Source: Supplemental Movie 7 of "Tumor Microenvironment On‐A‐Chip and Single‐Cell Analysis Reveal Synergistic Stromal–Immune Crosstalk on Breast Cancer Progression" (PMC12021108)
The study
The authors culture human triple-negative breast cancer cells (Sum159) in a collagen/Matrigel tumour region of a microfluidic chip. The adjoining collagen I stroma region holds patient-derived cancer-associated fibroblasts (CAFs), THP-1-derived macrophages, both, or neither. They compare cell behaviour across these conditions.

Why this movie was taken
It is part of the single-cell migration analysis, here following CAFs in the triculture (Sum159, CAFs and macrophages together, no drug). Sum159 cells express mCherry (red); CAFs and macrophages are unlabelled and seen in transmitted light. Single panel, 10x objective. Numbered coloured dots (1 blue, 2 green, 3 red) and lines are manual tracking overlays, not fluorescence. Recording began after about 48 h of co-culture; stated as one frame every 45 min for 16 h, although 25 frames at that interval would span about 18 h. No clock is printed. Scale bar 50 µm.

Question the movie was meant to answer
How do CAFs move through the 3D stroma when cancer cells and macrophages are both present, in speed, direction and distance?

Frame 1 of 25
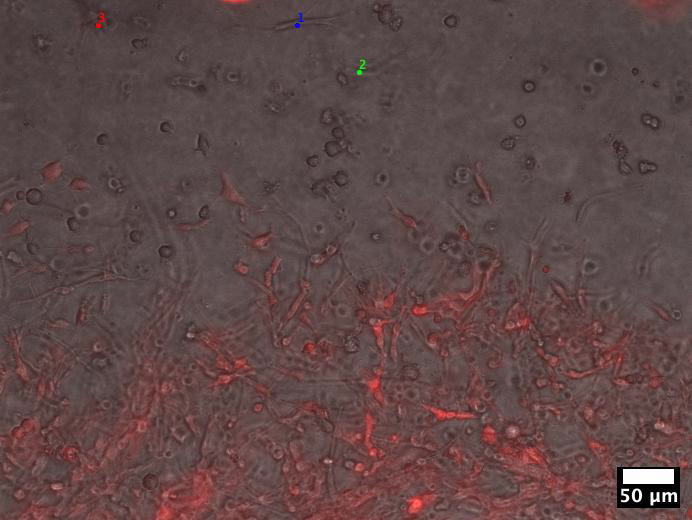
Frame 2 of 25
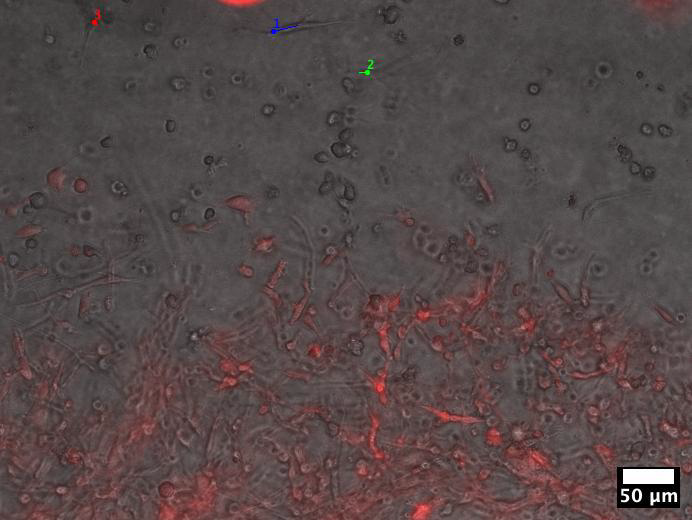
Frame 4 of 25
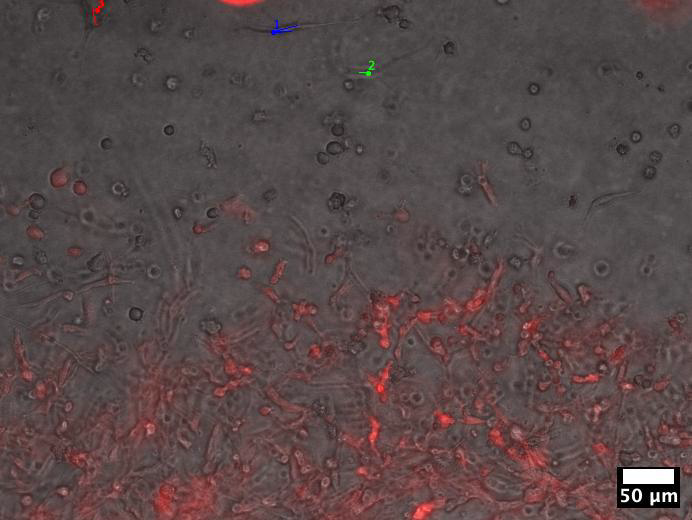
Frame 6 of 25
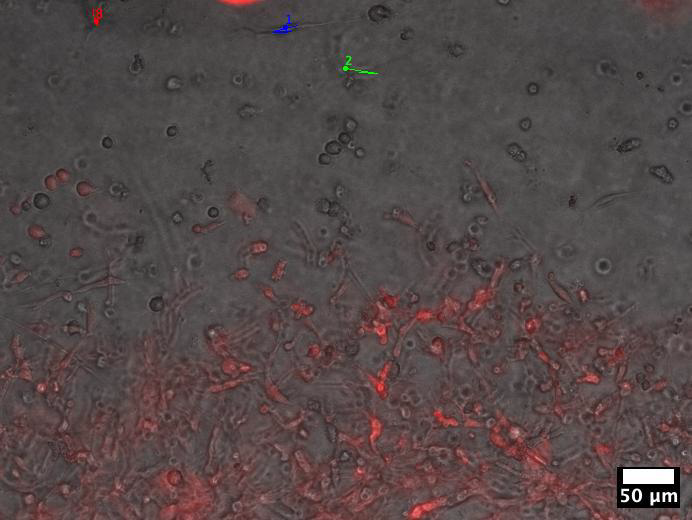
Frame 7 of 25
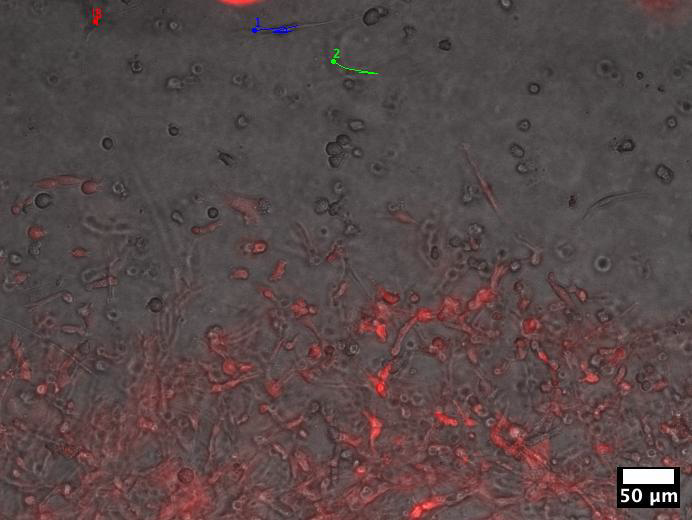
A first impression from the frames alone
Tracked CAF points wander over nearly stationary bodies. Seen: track lines fold back along CAF 1's spindle, around CAF 2's outline and onto CAF 3's process while the bodies stay put. Inference: path length and speed partly report where on a long cell the observer clicked. This could create or hide differences between conditions if cell length differs between them. It bears directly on the movie's question.

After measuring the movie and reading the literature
Hand-tracked fibroblasts "moved" while hardly moving
In this one triculture movie, hand-placed marks jump about 10-14 µm per frame along all three tracked fibroblasts although the parts of the cells that could be measured hardly move; this is clear for two of the three cells and less certain for the third, which is out of focus.

The movie should show how fibroblasts travel through the stroma with cancer cells and macrophages present. The first reader suspected that tracking marks wander while cells stay put. For the three tracked cells this holds, firmly for one, well for a second, less certainly for the third.

Movie S8 shows the same field, pixel-identical away from the drawings for frames 1-23, so the fibroblasts can be measured unmarked. Fibroblast 1 is a spindle with a clear nucleus. Over 16.5 h its nucleus travels 19 µm and its mark 305 µm, with uncorrelated steps; marks fall on processes either side. A second, whole-body measure gives 27 µm. Fibroblast 3's tail base moves 10 µm and its body centroid 39 µm, against 224 µm for its mark; the cell is cut by the image edge and changes shape. Fibroblast 2 is an out-of-focus C: its left arc moves 10 µm against 210 µm, but the whole-body tracker is unstable on it, and label 2 may join two cells. For cells 2 and 3 mark displacement grows with time, so random placement is not the full account.

Fixed specks read 0.2 µm/h and imposed shifts are recovered. Marks on one round, still cell scatter about 1 µm. That fits poorer landmarks on long cells, but one round cell does not test dependence on length. Drift does not explain the wander.

In the movie without macrophages, S3, marks follow moving or reshaping bodies in 3 of 3 fibroblasts. Scatter is of similar size there and still lengthens paths 1.2- to 2.6-fold. Mean marked speeds are 14.9 and 14.4 µm/h (three cells each), while body speeds are 7-9 µm/h in three cells without macrophages and about 2 µm/h in two measurable triculture cells, one of which reaches 6.2 in the worst setting. Placement scatter can thus hide a difference among these cells. Whether it changed the paper's averages, or whether macrophages slow fibroblasts, is untested: one field per condition, no repeat clicks, no fixed control.

The paper reports no significant fibroblast difference and describes only a manual tracking plugin. Figure 2C plots "directedness" near 2, impossible for a ratio capped at 1; its panel labels appear permuted.

That hand clicking inflates slow cells' speed is known: PMC2858025 found up to 410%, and PMC11842944 found differences between users. This is a new case of a known error. Retracking nuclei in the raw replicates would show whether it matters.

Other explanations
1. Bodies really move as the marks say: under 3% for CAF 1; about 10% for CAF 3 and 15% for CAF 2, where trackers disagree. Real shape change is seen (CAF 3's process, CAF 1's left process) and may explain part of the rising MSD of CAFs 2 and 3.

2. Tracks made on an unaligned stack, giving shared jitter: about 3%. Click-step correlations between cells are -0.20 to 0.39, weak but not all zero; drift is sub-pixel after frame 2.

3. Software snapping to a dark or bright pixel: about 10% as a contributor for CAF 1, whose clicks are at a local minimum in 35% of frames against 9% for shuffled frames. Not for CAFs 2 and 3 (4% each). This would still be placement scatter.

4. Deliberate tracking of a leading edge: about 5%. CAF 1's mark alternates from one side of the nucleus to the other.

5. Two cells joined under label 2: about 25%, CAF 2 only.

6. The landmark is a poor proxy for the cell: under 5% for CAF 1 (body centroid agrees), about 15% for CAF 3, whose tail may be anchored and whose body leaves the field.

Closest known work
PMC2858025 (opened), the nearest. One cell clicked 40 times had a centroid SD of 7.71 µm; adding such noise raised a slow cell's speed up to about fivefold ("up to 410%") and hardly changed a fast one. Same: placement error inflates slow cells most. Left as new: an instance in published 3D CAF tracks, measured against overlay-free copies of the same frames, and similar click speeds in two movies whose measured bodies differ. The principle is not new.

PMC11842944 (opened): click variability between users changes mean speed (p = 0.0017) in MDA-MB-231. Same cause; no CAFs.

PMC4439174 (opened): path length and tortuosity depend on positional error and sampling interval. Theory.

PMC3137636 (listed in a check, not opened): automated migration features in 3D gels.

One search each found no paper on macrophages slowing CAFs in 3D triculture and no correction to the source paper.

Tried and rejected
Stage drift: rejected as cause after frame 2. Shared jitter: weak. Snapping to local extrema: possible for CAF 1 only. Duplicated frames: no sign. CAF 2 lower-arm template: poor scores in frames 1, 2 and 23. Body-energy tracker on CAF 2: unstable, 2.8-8.1 µm/h. Random placement as a full account for CAFs 2 and 3: their MSD rises, so not complete. A difference in click scatter between the movies: not found, residuals 6-12 µm along the wider axis in Tri and 9-14 µm in CoCAF. Matching movie tracks to Fig. 2C: by eye only.

